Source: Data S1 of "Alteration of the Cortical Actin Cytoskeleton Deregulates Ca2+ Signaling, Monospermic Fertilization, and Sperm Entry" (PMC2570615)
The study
The authors add sperm to mature (postmeiotic) starfish eggs, untreated or treated with drugs that change actin, and follow intracellular calcium, F-actin and the egg surface to test what the egg's cortical actin does in fertilization.

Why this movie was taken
It is part of the basic description of fertilization in a normal egg of Astropecten aranciacus, with no actin drug. It is a close-up, in one panel, of the region where a sperm meets the egg. The picture is grey-scale transmitted light, so no colour or marker reports anything here; the calcium dye images of the same egg are shown separately in the paper. Eggs of this kind are up to about 200 µm across, so only part of one is in view. The printed clock is min:sec, from -00:10 to 13:53; in the matching figure, 0:00 is the sperm's arrival at the jelly coat, the layer outside the egg. There are 286 frames, on average about 3 s apart if evenly spaced. No scale is given. No structures are labelled in the first and last frames.

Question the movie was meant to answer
What do the sperm and the egg surface do where they meet, and when?

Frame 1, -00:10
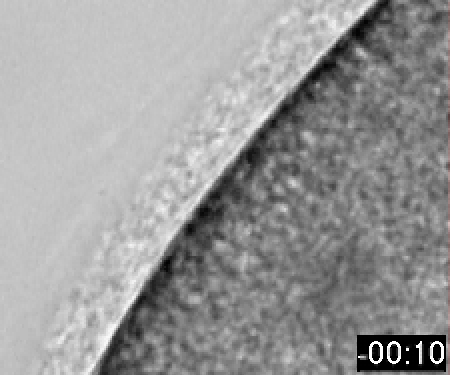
The egg is mature, unfertilized and waiting for sperm. Its yolky cytoplasm is packed with granules that scatter light, so it looks coarse and dark, and it ends at a smooth, gently curved surface. Immediately outside lies a finely textured band, most likely the jelly coat or its denser inner part. Beyond that is a clear zone, which could be seawater or a transparent outer layer of jelly.

In starfish generally, the jelly triggers the sperm's acrosome reaction: actin polymerizes into a long, thin process that crosses the jelly and fuses with the egg while the sperm head is still outside. The egg answers with a calcium rise that spreads from the fusion site. Cortical granules then empty beneath the vitelline layer, which lifts away as the fertilization envelope, and cortical actin builds a fertilization cone that helps draw the sperm in. This untreated egg should show the normal order and timing of those surface events, against which actin-drug effects can be judged.

Ten seconds before sperm reach the jelly, none of this has begun. I can identify no sperm in the band, the surface shows no bulge or dimple, and no gap separates an envelope from the egg. The vitelline layer must still lie tight on the plasma membrane, too close to resolve here, and the cortical granules, also unresolved, are presumably intact.

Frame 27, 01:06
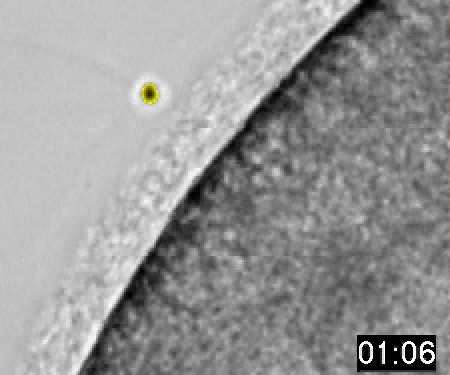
The sperm has docked in the egg's outer coat, and the egg has very probably already been activated while the head is still more than five head-widths from its surface. Until 0:25 the head is held just outside the textured band with no steady approach, so that clear zone is probably outer jelly.

At 0:27 a signal laid over the picture appears as a spot beneath the egg surface, about two and a half head-widths along from the point nearest the sperm. By 0:30 it fills a broad lens of cytoplasm and lines the surface. By 0:33 its front has crossed the visible cytoplasm while its strength beneath the cortex is already falling, and it fades inward and is gone by 0:51. The source of this overlay is not stated, but a travelling band from one spot is what a calcium wave, shown as moment-to-moment rises, would look like. In this species the wave is known to start at the sperm's contact with the egg while the head is still in the outer jelly (PMC7158055), contact being made by the tip of an acrosomal process about 20 µm long (PMC10000582). Fusion at that oblique spot is therefore likely, though I cannot resolve the process.

The head then moves inward by about half its width by 0:54, as a tethered head would, and gains a little more on the jelly to 1:06 while egg and jelly shift outward together. A faint curved line behind it is probably its tail. The egg surface stays smooth until 0:54 and is slightly uneven at 1:06, with no clear cone or envelope gap.

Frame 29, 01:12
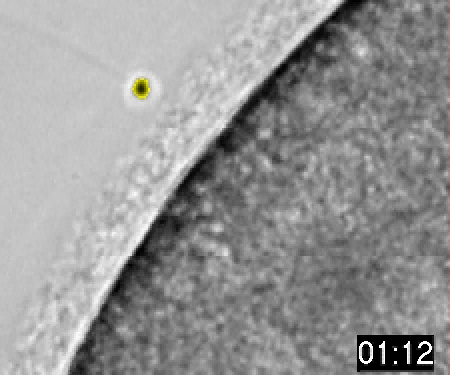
The egg is probably starting to lift its vitelline layer where it faces the sperm, although the evidence is still slight. The pale rim between the dark egg edge and the textured jelly grows a little broader from 1:06 to 1:12, and a faint line runs parallel to the surface within it. That would fit the first cortical granules releasing their contents and pushing the layer off the plasma membrane, but a change of focus as the egg drifts could also broaden a bright rim.

The unevenness at 1:06 has largely smoothed out, so it is weak evidence of a cortical response. No fertilization cone is visible.

Sperm, jelly and egg shift outward together. The distance from head to dark egg edge barely changes, but the head lags behind the jelly by about a quarter of its width, so it is still being drawn slowly through the outer jelly. It remains outside the inner jelly, still probably tethered, with its faint tail now trailing straighter behind it.

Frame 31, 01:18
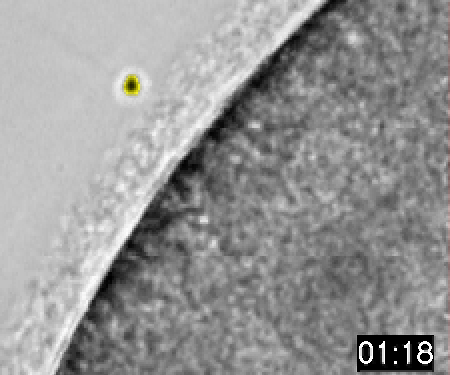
The egg now looks more convincingly to be lifting its vitelline layer, the first stage of a fertilization envelope. Between 1:12 and 1:18 the pale rim outside the dark cortex separates into two bright lines with a thin grey strip between them. The split is clearest about two head-widths along the surface from the point nearest the sperm, where the edge has a slight step, and can be followed some way along the surface on both sides. That step lies close above the spot where the superimposed signal began at 0:27. Focus drift could still contribute, but the progressive, stepped separation favours real lifting. Cortical granules are probably emptying into this narrow space, where their contents would draw in water and push the layer outward; neither the granules nor their release is resolved.

The sperm head is still outside the inner jelly. Egg and jelly drift outward more than the head does, so it gains about a quarter of its own width. The envelope is thus rising while the head is still outside, consistent with fusion through an unseen acrosomal process. No fertilization cone is visible.

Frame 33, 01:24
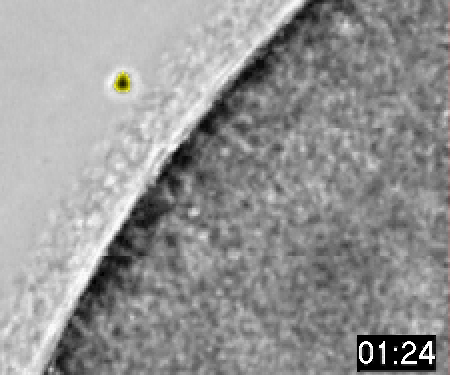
The egg continues to loosen its vitelline layer, and its own surface is now becoming rough beneath it. From 1:18 to 1:24 the pale rim near the sperm divides into several fine parallel lines, and the dark cortical edge there turns from almost straight to finely notched. Roughening just beneath a separating layer is what patchy cortical granule release would produce, as membranes fuse and their contents swell the narrow space. I still cannot resolve a granule, and focus drift may exaggerate the lines. No rounded, fully raised envelope or fertilization cone is visible.

The sperm head remains outside the inner jelly and gains perhaps a fifth of its width on the jelly, as both drift outward. That is consistent with a slow pull on a tethered head. The stepped edge stays about two head-widths along from the surface point nearest the sperm, close to where the superimposed signal began. It therefore probably marks an oblique fusion site, although fusion itself is not seen.

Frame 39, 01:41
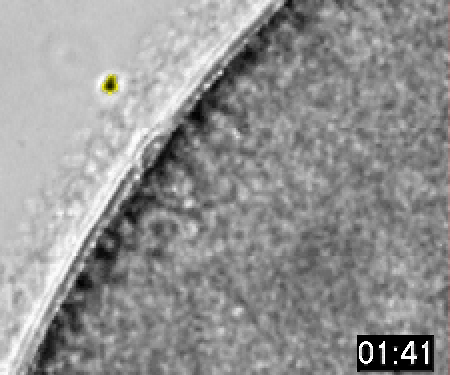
The egg is now clearly raising its fertilization envelope, and it is forming a local bulge at the stepped site near the sperm. From 1:27 the step swells into a low dome, and by 1:41 a grey, lens-shaped body lies between the dark cortex and the bright lines arching over it. A narrow grey gap also opens along the surface, plainly on one side of the dome by 1:32 and on the other by 1:35 to 1:41. Cortical granule contents are probably drawing water into this perivitelline space; the bright beads lining it could be release sites or remaining membrane attachments.

The dome could be an early fertilization cone, built of actin-rich, granule-poor cytoplasm, or a blister where the envelope lifted first. Its defined inner outline makes a cone plausible, and it lies within about half a head-width, along the surface, of where the superimposed signal began, which strengthens the reading of an oblique fusion site.

The head is still at the outer margin of the inner jelly, but it is not idle. From 1:24 to 1:41 it advances through the jelly by more than half its width, and it slips sideways a little toward the dome. A slanting pull from a tether fused near the dome would do both.

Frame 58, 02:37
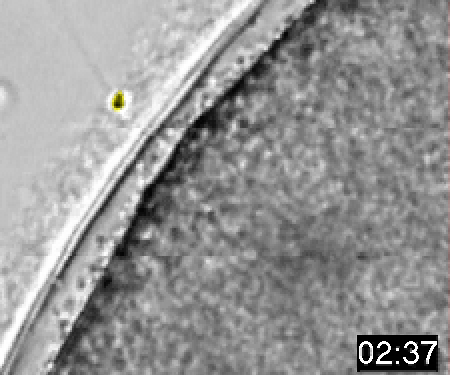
The egg has turned its narrow envelope gap into a continuous perivitelline space, so cortical granule exocytosis has probably run along the whole visible surface. The space widens steadily from 1:41 to roughly two head-widths at 2:37, and the fertilization envelope now stands as a smooth, distinct layer. After the first seconds the envelope hardly moves; the widening comes mainly from the egg surface drawing back. Osmotic water entry could push the two apart, and cortical contraction or egg displacement could add to it.

Small dark bodies appear in the space from about 2:11, mostly close to the egg surface; they could be undispersed granule contents or bits of cytoplasm. The egg's edge changes from ragged to sharper and slightly faceted, perhaps as the cortex reorganizes.

The dome loses its separate outline by about 2:11 and merges into the widening space. By 2:37 the egg edge at that site juts out between two blunt corners, and pale, grainy material spans the gap from it to the envelope. This could be the early cone persisting, or a place where envelope and egg still adhere.

The sperm head remains outside the envelope with its tail trailing. It advances about a head-width toward the envelope and slips sideways by about half a head-width toward the dome site, which reduces the oblique offset.

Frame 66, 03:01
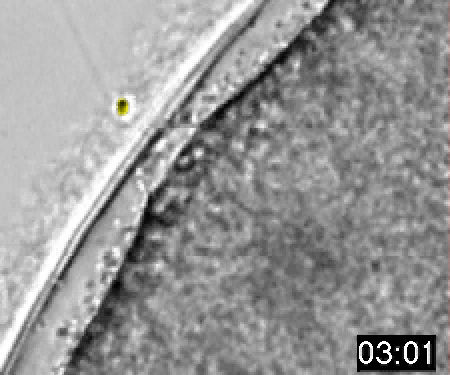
The egg surface is drawing away from the fertilization envelope everywhere except near the sperm, where a patch stays held out. From 2:37 to 3:01 the perivitelline space widens on both flanks mainly because the dark egg edge recedes while the envelope hardly moves. Water entry and cortical contraction could both contribute, as could slight egg displacement.

The held-out patch now has angular shoulders, and pale, grainy material bridges it to the envelope. From about 2:46 a thin bright line sharpens at one shoulder and curves up toward the envelope. This bounded, granule-poor material could be an actin-rich fertilization cone; a remaining adhesion between envelope and egg could look similar. The patch includes the old step and is centred close to where the superimposed signal began, as a cone at the fusion site should be. Because the sperm head has slipped sideways along the jelly, the patch now also lies roughly opposite it.

The sperm head creeps somewhat less than half its width nearer the envelope, tail still trailing. It remains outside, consistent with a slow pull through an unseen acrosomal process.

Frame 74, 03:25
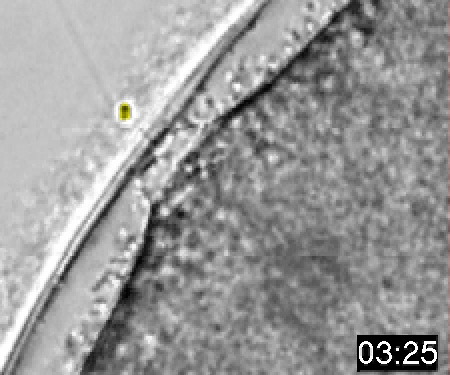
The egg surface keeps withdrawing from the envelope on both sides of the sperm site, while the patch at that site stays tethered. From 3:01 to 3:25 each flank recedes by about another head-width, and the envelope barely shifts. The patch's lower shoulder retreats much less, so its corner stays sharp.

Pale, granule-poor material still fills the patch and bridges it to the envelope, and its base becomes slightly longer. An actin-supported fertilization cone would resist the withdrawal like this, but a persistent membrane-envelope adhesion could too. The bright line at the lower shoulder is clear to about 3:10, then looks more beaded, perhaps from strain or slight refocusing.

The small bodies follow the retreating egg surface, leaving clear fluid beside the envelope. They are therefore probably attached to the egg or held in material coating it, rather than freely dispersed.

The sperm head, its tail still straight, creeps about a third of its length toward the envelope but remains outside.

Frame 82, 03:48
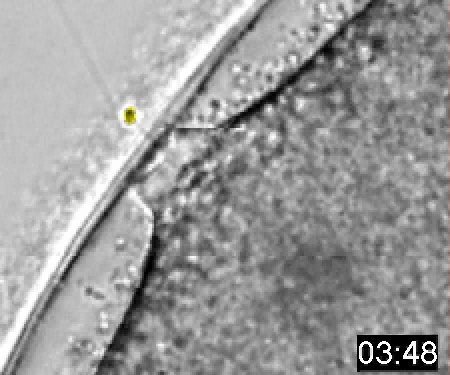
The egg surface keeps withdrawing on both flanks, leaving the patch facing the sperm as a stout, broad-based projection that reaches the envelope. Each flank recedes by roughly a head-width from 3:25 to 3:48 while the envelope stays put. The lower shoulder holds, and its bright edge sharpens into a continuous oblique line. The upper shoulder looks cut off straight, but a horizontal image seam crosses there.

The pale material's bright inner boundary breaks up by about 3:40, and coarse granules now border it directly. That continuity with egg cytoplasm favours a fertilization cone, probably actin-supported, over a blister. An adhesion to the envelope could still help hold the projection out.

The sperm head creeps another third of its length toward the envelope, directly opposite the patch, and remains outside. This alignment suits a taut, unseen acrosomal process.

Some small bodies change position between moments and now lie well off the egg surface, so I overstated their attachment at 3:25.

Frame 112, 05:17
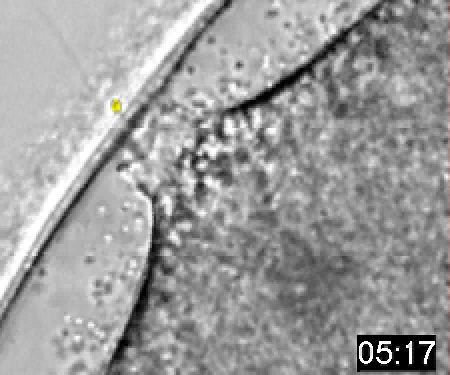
The egg's projection is growing outward and becoming ruffled, which strengthens the fertilization-cone reading. From 3:48 to 5:17 the envelope moves outward while the flanking egg surface barely shifts, yet the pale, granule-poor material keeps nearly reaching the envelope, so the projection has lengthened. Coarse granules gather at its base. Its lower shoulder loses its smooth bright edge and frees its corner from the envelope by about 4:18 to 4:33, then turns jagged, with small points by 4:48. A passive adhesion should not produce such restless edges; actin polymerizing beneath the membrane probably does, although traction from remaining contacts could help stretch it. The upper shoulder is ragged too, so its straight edge at 3:48 was the image seam.

The sperm head now sits against the outer face of the envelope, facing the cone, largely because the envelope came to it. It looks smaller and paler from about 4:48; it could be tilting, defocusing or starting to enter the envelope, but the added tint obscures its true outline. The tail remains outside.

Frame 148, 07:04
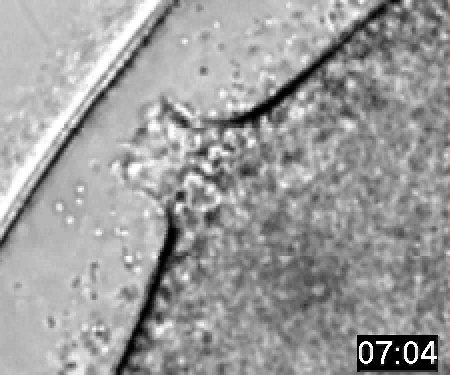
The sperm head is probably passing through the fertilization envelope into the cone, which then lets go of the envelope abruptly. From 5:17 to 6:28 the head moves from the envelope's outer face into its bright band. Its marking ends by 6:31, leaving a small grey body in the band, and by 6:43 to 6:46 a grey smudge bridges the envelope directly opposite the cone, probably the head in transit. In this species sperm are described as entering by passing through the envelope (PMC7158055), but actual entry into cytoplasm is not resolved here, and what is probably the tail still lies faintly outside until about 7:04.

The cone stays engaged meanwhile: its lower edge reforms as a smooth lip by 5:35, then tapers to the envelope, with fine streaks inside by 6:28 that could be actin-supported folds. The lip begins to pull back from about 6:46. Contact then breaks between 6:58 and 7:01. The cone front retreats more than a head-width in that single step and nearly as far again by 7:04, and the egg cytoplasm behind it starts moving inward at the same moment. A frilled projection is left in clear fluid. Such a snap suggests that the cone or sperm had tethered egg to envelope under tension, though active cone retraction could contribute.

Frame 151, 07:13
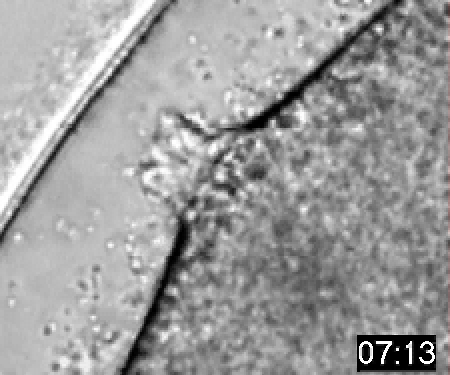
The released egg keeps recoiling from the envelope, but the movement is slowing, as expected when tension that has lost its tether relaxes against viscous cytoplasm and fluid. The frilled cone and both flanks draw inward together while the envelope stays put. The cone's lower lobe retreats by roughly a quarter of the cone's length from 7:04 to 7:13, with smaller steps each time. Because the flanks move too, this is mostly bulk withdrawal, with only slight shortening of the cone itself.

The cone remains a clear, folded outgrowth. Its folds sharpen into finger-like lobes, and by 7:10 a dark line crosses its base in line with the flanking egg edge, with coarse granules on the egg side. An actin-rich meshwork that excludes granules could make this boundary, perhaps as the cortex reorganizes beneath the cone, though refocusing could accentuate it.

I can identify no sperm head in the cone or at the envelope, and the faint possible tail is no longer visible, so entry remains inferred.

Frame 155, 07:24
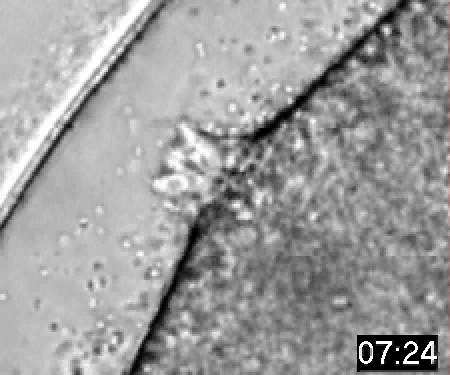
The egg is still withdrawing from the envelope, and the neck joining it to the fertilization cone is now narrowing. From 7:13 to 7:24 the cone tip and both flanks pull inward by modest amounts while the envelope shifts slightly outward, so the perivitelline space widens from both sides. The cone travels with the egg and keeps roughly its length, which again points to bulk withdrawal rather than cone collapse.

The dark edge of the lower flank extends farther toward the cone, bringing the two flanks closer together and narrowing the base by perhaps a quarter. Cortical actin and myosin could be contracting around the neck, but simple elastic rounding of the freed surface would look similar. The cone's folds persist as a few thick lobes.

The dark line across the base breaks into granular patches by 7:24, so it was weaker evidence for a stable, granule-excluding boundary than I suggested at 7:13. A pale oval lobe is probably a fold; I cannot identify a sperm head there.

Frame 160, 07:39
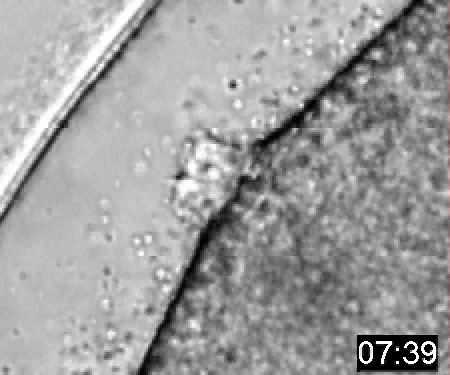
The egg is drawing a nearly continuous edge beneath the fertilization cone, so the neck between cone and granular cytoplasm keeps narrowing. From 7:24 to 7:39 the dark edge of the lower flank advances across the cone base, most clearly from 7:30, and the remaining gap shrinks by more than half, leaving a small notch near the upper flank. Coarse granules that had reached into the neck now lie behind this edge. Cortical actomyosin could be tightening there, or the freed surface may be rounding elastically. The cone could also be tilting out of focus so that the egg edge shows past it, so I would not call it pinched off.

Both flanks withdraw a little further and the cone travels with them, becoming slightly shorter and more compact as its finger-like lobes merge into rounded folds. Its actin support may be reorganizing. This more persistent edge partly restores the boundary I doubted at 7:24. I still cannot identify the sperm head.

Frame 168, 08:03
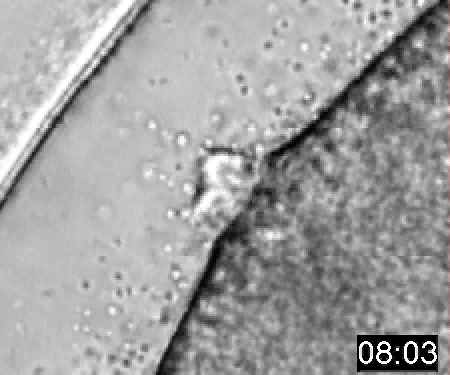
The egg is still withdrawing slowly from its envelope, and the fertilization cone is condensing into a smaller, smoother body. From 7:39 to 8:03 both flanks move inward and the envelope shifts slightly outward, so water entry into the perivitelline space could be adding to the relaxation of the egg. The cone rides with the surface and loses only a little length and width. Its separate lobes fuse by about 7:48 into one ridged, angular mass. Actin turnover could be removing support for the folds, or the membrane could be relaxing after release.

The neck does not close further. The dark edge across the cone base thins and pales from about 7:51, and the short notch near the upper flank persists, so I overread the advancing edge at 7:39; tilt or focus probably contributed, and constriction now looks less likely. A small dark spot inside the upper base travels with the cone from 7:48. It could be a granule or fold, and I would not call it the sperm head.

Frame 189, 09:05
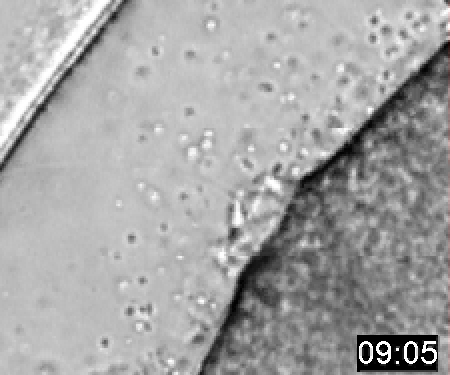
The fertilization cone is flattening and crumpling while the egg surface keeps backing away from the envelope. From 8:03 to 9:05 both flanks withdraw at a nearly steady pace by most of the cone's height, and the envelope moves outward about half as far. Water entry probably contributes to the wider space, although egg shrinkage or drift cannot be excluded. Such a steady withdrawal, two minutes after release, is no longer simple recoil.

The cone rides inward with the surface. Its high upper corner rounds off by 8:36, its height falls modestly, and by 9:05 its smooth mass has become a paler, broken set of folds. Loss of actin support could let the membrane crumple like this, but tilt or refocusing could also lower the contrast, so I would not call it resorbed. A nearly continuous granule boundary now runs beneath it, yet the shoulders stay equally far apart, which further weakens constriction of a neck.

Beads beside the cone stay behind as the egg retreats, so many are suspended in the fluid. I still cannot identify a sperm head.

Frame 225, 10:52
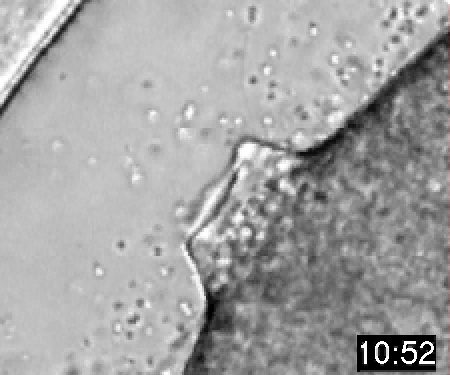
The fertilization cone is re-expanding and filling with egg cytoplasm. Its crumpled folds gain a smooth outline by 09:23 to 09:41. From about 09:58 the boundary across its base breaks up, and by 10:52 coarse granules occupy its inner part. The base is then about half as wide again and the cone taller. Loosening of cortical actin at the base probably lets cytoplasm flow in, perhaps pushed by cortical tension elsewhere. Tilt back into focus could contribute, but widening together with granule entry favours real remodelling.

The flanks stop withdrawing at about 9:26 and then shift outward by about a head-width. The envelope moves farther, so the perivitelline space still widens, consistent with water entry or drift.

A very faint thread runs through the perivitelline space toward the cone's upper shoulder at 09:41 and again at 10:34. It could be the sperm tail, which would suggest that the sperm is lodged in the cone, but I cannot identify the head among the granules.

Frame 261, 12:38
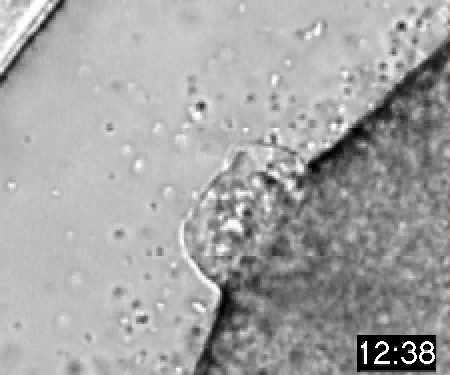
The fertilization cone is filling with egg cytoplasm and changing from an angular, folded outgrowth into a rounded, bleb-like dome. The ridge along its outer face fades by 11:45 to 12:03, then its pointed lower corner rounds between 12:03 and 12:21. Coarse granules move closer to the outer membrane, although a granule-poor pocket remains near the upper corner. Cortical actin that held the corners and excluded granules is probably thinning, letting cytoplasmic pressure and membrane tension smooth the surface; refocusing could have helped hide the ridge.

The flanks withdraw again late in the interval while the cone's outer face nearly holds its place. The cone therefore stands taller partly because the egg recedes around it, and its base narrows slightly instead of widening further. The envelope keeps moving outward.

The faint thread toward the cone's upper shoulder reappears at 11:10 and 11:27, which strengthens the sperm-tail reading. I cannot follow it later, and the head remains unidentified among the granules.

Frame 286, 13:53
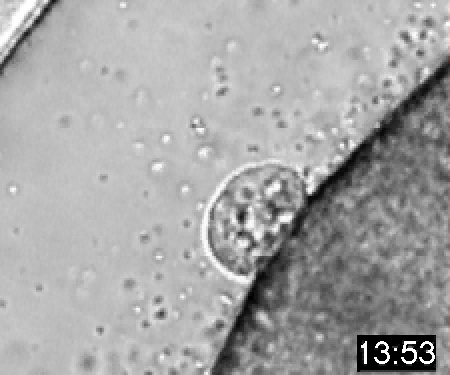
The fertilization cone is rounding into a smooth, granule-filled bleb as a boundary re-forms between it and the egg. By about 13:29 its last upper corner and granule-poor pocket are gone. From 12:50 a dark edge extends from the upper shoulder across the base and is nearly continuous by 13:53. Meanwhile the base narrows by about a third and the cone keeps its height, so some cytoplasm has probably returned to the egg.

Membrane tension and cytoplasmic pressure would round a bleb whose actin support has weakened, while cortical actomyosin could be reassembling and tightening across its base. Unlike at 9:05, the shoulders really approach each other, so constriction is plausible again. Tilt could still project the egg edge across an open neck, so pinching off is not shown. Granules change arrangement inside, suggesting fluid cytoplasm.

The flanks withdraw a little further, carrying the cone with them, and the envelope edges outward. Neither sperm head nor tail is identifiable, so entry remains inferred to the end.

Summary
A starfish egg answers sperm contact by changing its surface, long before the sperm head arrives. In starfish generally, the sperm fuses through a thin actin process, calcium rises, cortical granules empty, an envelope lifts and an actin-rich cone helps bring the sperm in. Here the unfertilized egg had a smooth surface beneath tight coats (-00:10). The sperm head docked in outer jelly at about 0:01 and was held there. From 0:27 a superimposed signal, very probably calcium, started at one spot beneath the surface, oblique to the sperm, and swept across the visible cytoplasm by 0:33. The head then crept inward and slipped sideways toward that site. The vitelline layer was probably lifting by 1:18 and clearly by 1:41, with a dome at the same site. The egg surface then withdrew on both flanks while a granule-poor projection, probably the fertilization cone, stayed out at that site and became ruffled by 5:17. The head reached the envelope, and a grey smudge bridged it around 6:46. Cone and envelope separated abruptly between 6:58 and 7:01, and the egg recoiled. The cone condensed, crumpled by 9:05, refilled with granular cytoplasm by 10:52 and became a rounded bleb by 13:53, probably as its actin support changed.

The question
The movie answers this well for order and timing: head held outside the inner jelly (from 0:01), a travelling signal (0:27 to 0:48), envelope lifting and a local dome (1:18 to 1:41), flank withdrawal around a held-out patch (2:37 to 3:48), a ruffled cone facing the head at the envelope (5:17), separation (6:58 to 7:01) and a persistent cone that ends as a bleb (7:39 to 13:53). Sperm entry is only inferred: the head's marking ends by 6:31 and I never identify it inside the egg. A projection alone does not prove entry, because in the study's heparin-treated egg tall projections form while the head stays outside. The acrosomal process, fusion, cortical granules and actin are not resolved, and the overlay's identity as calcium is inferred from its behaviour.

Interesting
1. The signal's origin, the dome and the later cone coincide along the surface to within about half a head-width, some two head-widths from the point nearest the docked sperm. The tether probably fused obliquely and then drew the head sideways. I am confident of the match, less of the pull. A labelled acrosomal process would test it.

2. The cone and flanks sprang inward when contact broke, slowing within about ten seconds, and the egg then kept withdrawing steadily until about 9:00. Cone, sperm or adhesion may have held egg to envelope under tension, but the later withdrawal needs another cause, such as water entry, contraction or drift. Laser-cutting the bridge earlier should trigger the snap; inhibiting myosin would test active retraction.

3. The cone outlasted the sperm's disappearance by about seven minutes, crumpling and then filling with granules. Its actin may thin, admitting cytoplasm, then re-form across the base. I am confident of the shape change but unsure about actin and whether the neck narrows. A faint thread toward the cone (9:41, 10:34, 11:10 and 11:27) could be the sperm tail, with low confidence. Three-dimensional F-actin imaging with labelled sperm would settle both.

